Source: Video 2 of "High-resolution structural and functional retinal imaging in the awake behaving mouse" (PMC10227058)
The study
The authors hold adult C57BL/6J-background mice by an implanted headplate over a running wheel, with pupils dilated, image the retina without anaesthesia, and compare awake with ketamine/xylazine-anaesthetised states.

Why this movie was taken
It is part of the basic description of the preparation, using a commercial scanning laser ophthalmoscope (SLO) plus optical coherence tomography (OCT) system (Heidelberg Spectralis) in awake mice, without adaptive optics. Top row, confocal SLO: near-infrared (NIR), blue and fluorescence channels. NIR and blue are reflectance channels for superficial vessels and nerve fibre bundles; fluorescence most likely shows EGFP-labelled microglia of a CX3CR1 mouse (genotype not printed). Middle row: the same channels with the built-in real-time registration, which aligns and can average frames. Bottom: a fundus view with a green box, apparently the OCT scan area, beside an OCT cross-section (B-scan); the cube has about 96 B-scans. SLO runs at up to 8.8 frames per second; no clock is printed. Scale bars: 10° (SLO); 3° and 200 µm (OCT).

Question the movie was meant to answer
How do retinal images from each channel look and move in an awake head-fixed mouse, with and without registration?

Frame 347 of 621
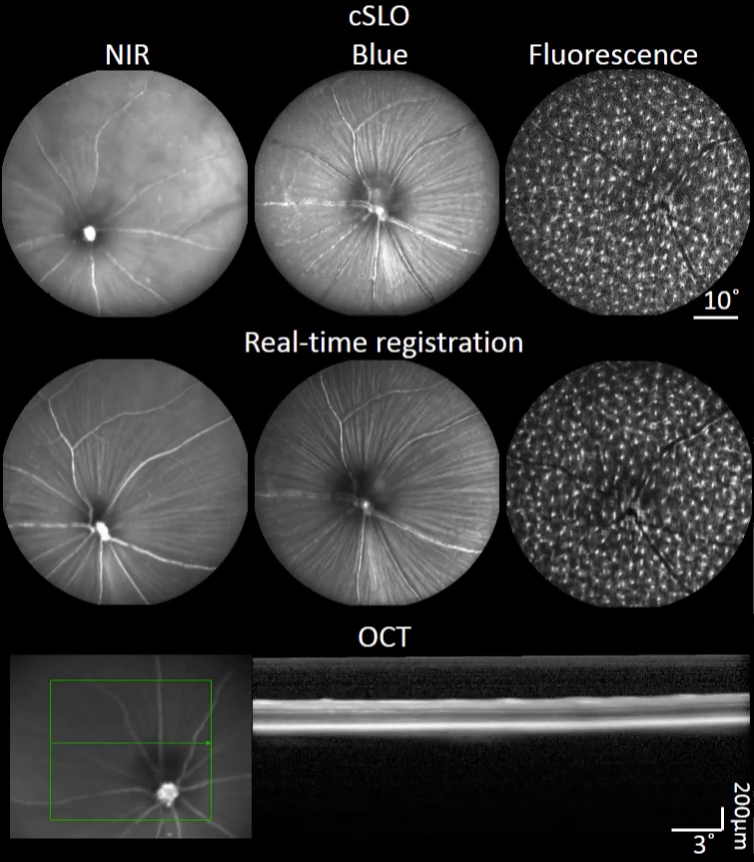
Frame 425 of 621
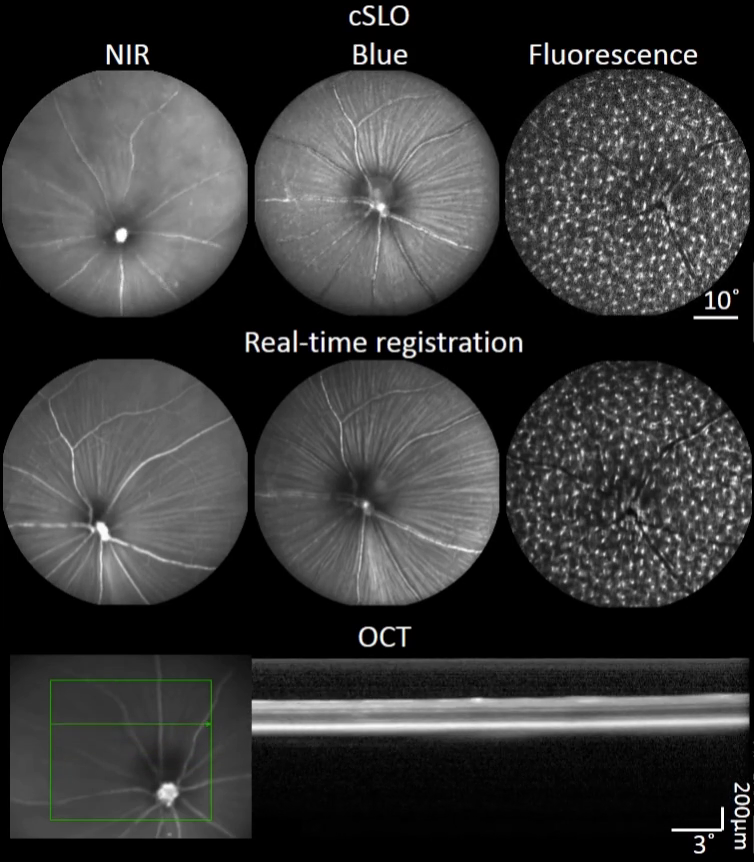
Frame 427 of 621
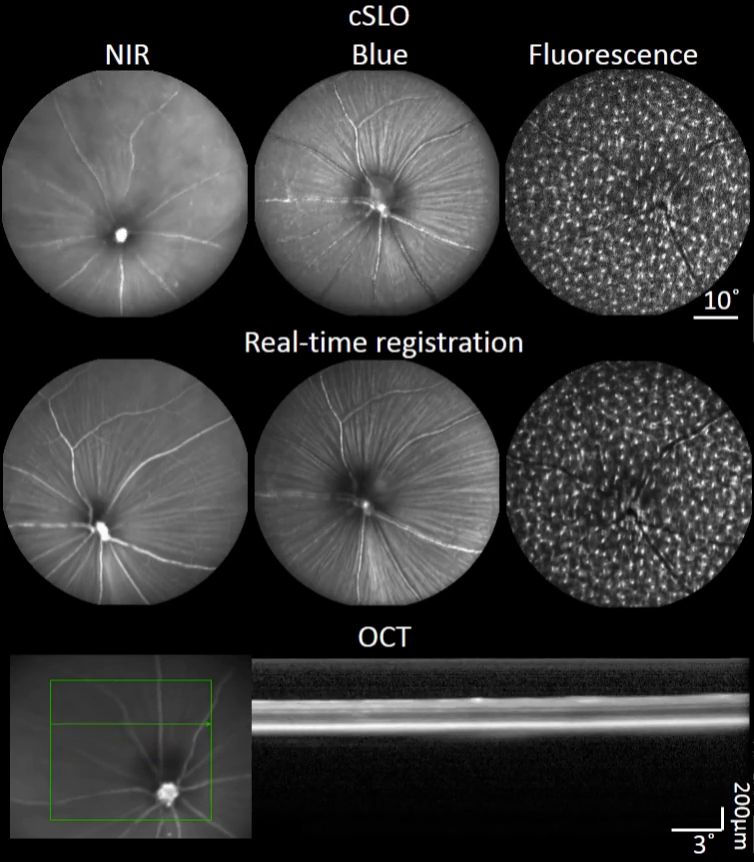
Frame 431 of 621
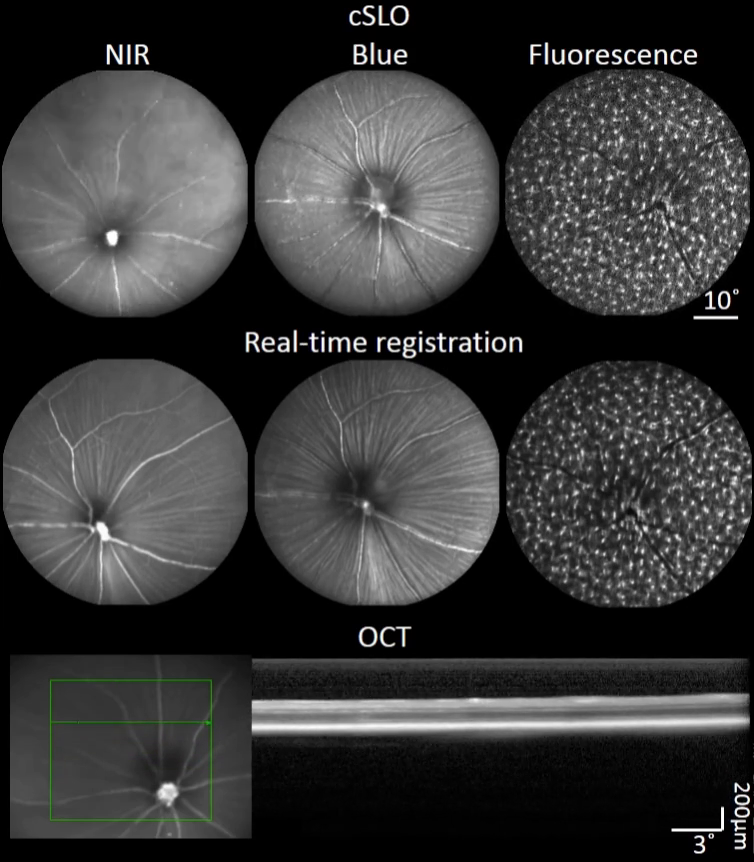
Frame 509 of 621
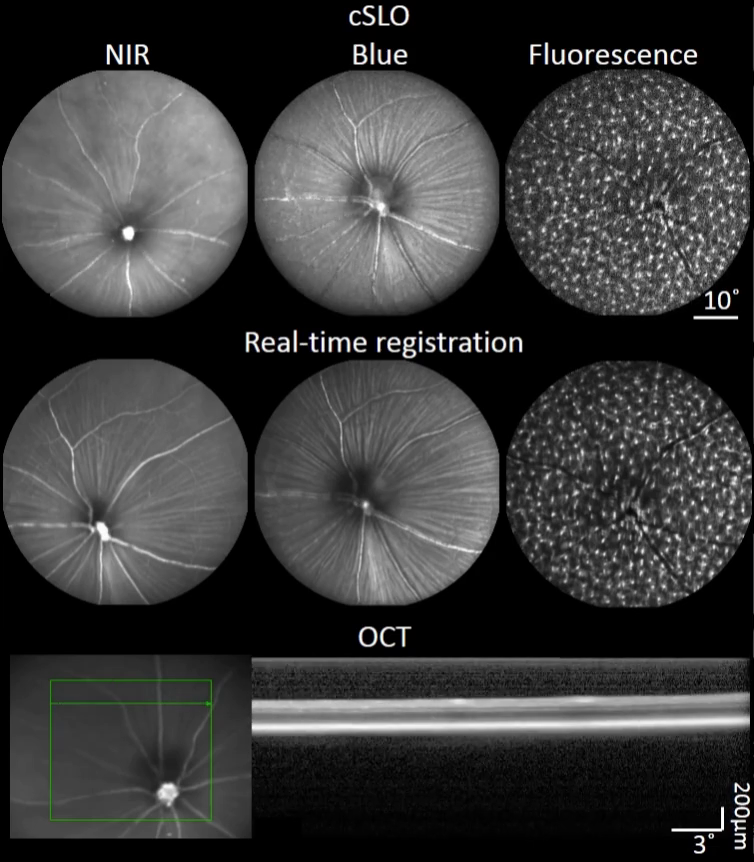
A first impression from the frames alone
The eye holds steady about 8° away from the position it had just been decaying toward, which a leaky integrator with one fixed null does not predict. Seen: after the large saccade and corrective step, the disc slides in with a decelerating course and has nearly stopped by about frame 371. After the frame 389 event and the second blink-like event it settles about 8° farther along (my reading against the scale bar) and wanders only about 0.5° through frames 509-607, roughly 3 s. Established: a leaky gaze-holding signal pulls the eye back toward a null at a speed proportional to eccentricity. Inference: with a single null near the frame 371 position and a time constant near 2 s, the later gaze should have slid back several degrees, but it did not. Either the null moved, for example with posture or attempted head orientation, or the slow return is post-saccadic relaxation or a commanded recentring. This weakens the leak explanation in my earlier notes and summary.

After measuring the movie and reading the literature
Mouse eye holds still at two positions
In one minute of recording from one awake, head-fixed mouse, the eye slid for a second or two after quick movements and blinks and then held almost still at two positions about 5° apart, which rules out a fast (about 2 s) spring back to the place the first reader proposed but does not show that the resting place moved; the authors already plot this trace.

First, what could not be tested. The claim of a moving set point needs head torque or wheel data, a second eye, darkness and more mice. None is available for this minute. All counts below come from one eye of one mouse.

A mouse holds gaze with a brainstem integrator. If it leaks, the eye drifts towards a null, faster when further away. The first reader saw the eye glide towards one place, then sit quietly about 8° beyond it.

The pixels agree. The disc glides from 66 to about 95 px over frames 269-385, tau 1.76 s, still moving 0.8°/s near the end. After a saccade at 389 it drifts further away at 1.3°/s. After a blink at 429 it settles at 128 px and stays, SD 0.25°, no slope. The offset is 7.8-8.0°. The fast leak predicted a 5.7° return. A ~2 s leak to the first reader's null is refuted in this event.

The wider claim shrinks. Supplementary Video 4 contains the same recording, extended to a minute. Of 7 slow segments with data beyond 2 s, 3 hold steady, 3 still drift and 1 is unclear. The steady ones sit at two positions about 5° apart, and both holds at the further position began after blinks.

One null with one leak fits worst in all 10 leave-one-out fits. One fixed null with a slow leak plus a short slide is slightly better than free plateaus in all 10, but by as little as 3 BIC units. Against it, no late drift is significantly leftward in 7 segments, although the fitted null of 36° requires a slow leftward return from 39°. So neither a slow leak nor a moving null is shown. The economical reading is a 0.5-2 s slide after saccades or blinks, then good holding; about 60%. Attempted head turning could choose the new position (PMC7284311); a blink-reset resting position also remains open.

The source paper already shows these data: Video 4 plots the trace, Figs S3 and S4 show its blinks and opening seconds, and the text reports several preferred gaze directions. It does not test a leak in the passages I read.

One residue: early slides are significantly rightward in 12 of 14 segments and significantly leftward in none, after jumps in either direction, though 6 follow blinks. Zebrafish show directional post-saccadic asymmetry with similar time constants (PMC5050213). With the nasal side unlabelled, a constant bias is equally possible.

Verdict: real and correctly seen; the fast single-null leak fails here; the moving set point is unproven; otherwise ordinary and already plotted.

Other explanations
1) Single null with ~2 s leak at the first reader's position: rejected in this event by drift away at 1.3 deg/s and by zero slope against a predicted 5.7 deg return. <2%.
2) Moving set point (attempted head rotation, posture, interest): FOR: parallel velocity-position lines R2 0.63 against 0.14 for one line. AGAINST: after parameter penalty no gain (BIC -14 against -16), and time since the last movement alone does better (-39); slightly worse in all 10 leave-one-out position fits. The needed test, head torque or wheel signal for this minute, is not available. ~20%.
3) Blink-linked displacement and recovery: larger than I first allowed. Fig. S3, whose times match my dark frames (6.1, 13.7, 30.4, 46.4 s), also marks blinks near 53 and 56 s; 6 of 13 slides follow a blink (call 20.0/21.2 s one slide), and both holds at 39-40 deg began after one. It cannot be the whole story: slides after 8.2, 12.6, 20.0 and 43.0 s follow no marked blink. Part-contributor; a blink-reset resting position is not excluded. ~15%.
4) Optics or head slip: NIR level similar across plateaus (95-104), disc y within 0.5 px for the two compared plateaus. A 2-4 deg image rotation between plateaus was measured, but with poor registration (error 0.6-0.8); it goes against a pure horizontal shift and is unresolved. ~3%.
5) Splice, registration or time-scaling artefact: rejected by Video 4 timestamps and trace match.

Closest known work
Nearest: PMC10227058 (source, opened): the same trace, and several preferred gaze positions. Left as new: only the numerical rejection of a fast leak and the one-way slide.
PMC5050213 (opened, a check, beginning): zebrafish larvae in the dark; post-saccadic centripetal drift, 1.8 s nasal-to-temporal and 3.8 s temporal-to-nasal, modelled with separate burst and integrator pools. Same: directional asymmetry, similar time constants. Differs: species, darkness, binocular, always centripetal.
PMC7284311 (opened, passages): restrained-mouse eye movements always accompany attempted head movements; no drift analysis seen.
PMC8747496 (opened, passages): head-fixed mouse saccade endpoints vary with stimulus; no drift data seen.
PMC3937552 (opened, passages): zebrafish integrator organised round one central null, slow drift to it.
PMC6910917 (opened, passages): null shift from velocity-position regression after 20 min optokinetic adaptation, zebrafish.
PMC3637181 (abstract only): human gaze-holding and limits of the linear leak.

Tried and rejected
Velocity-position regressions and position fits, with thinning and leave-one-out. My earlier claim of steady holds at 'several' positions is narrowed to two. Earlier claim of 96% rightward early windows is replaced by segment counts. Pupil circle in Video 3: discontinuous, unused. Log-polar torsion: poor quality. Exponential fit of frames 393-425: asymptote unconstrained (121-400 px). Literature searches found no direct mouse match in the open subset; weak evidence of absence. Tests needed but not possible here: head torque, wheel signal, second eye, light against dark, another mouse.

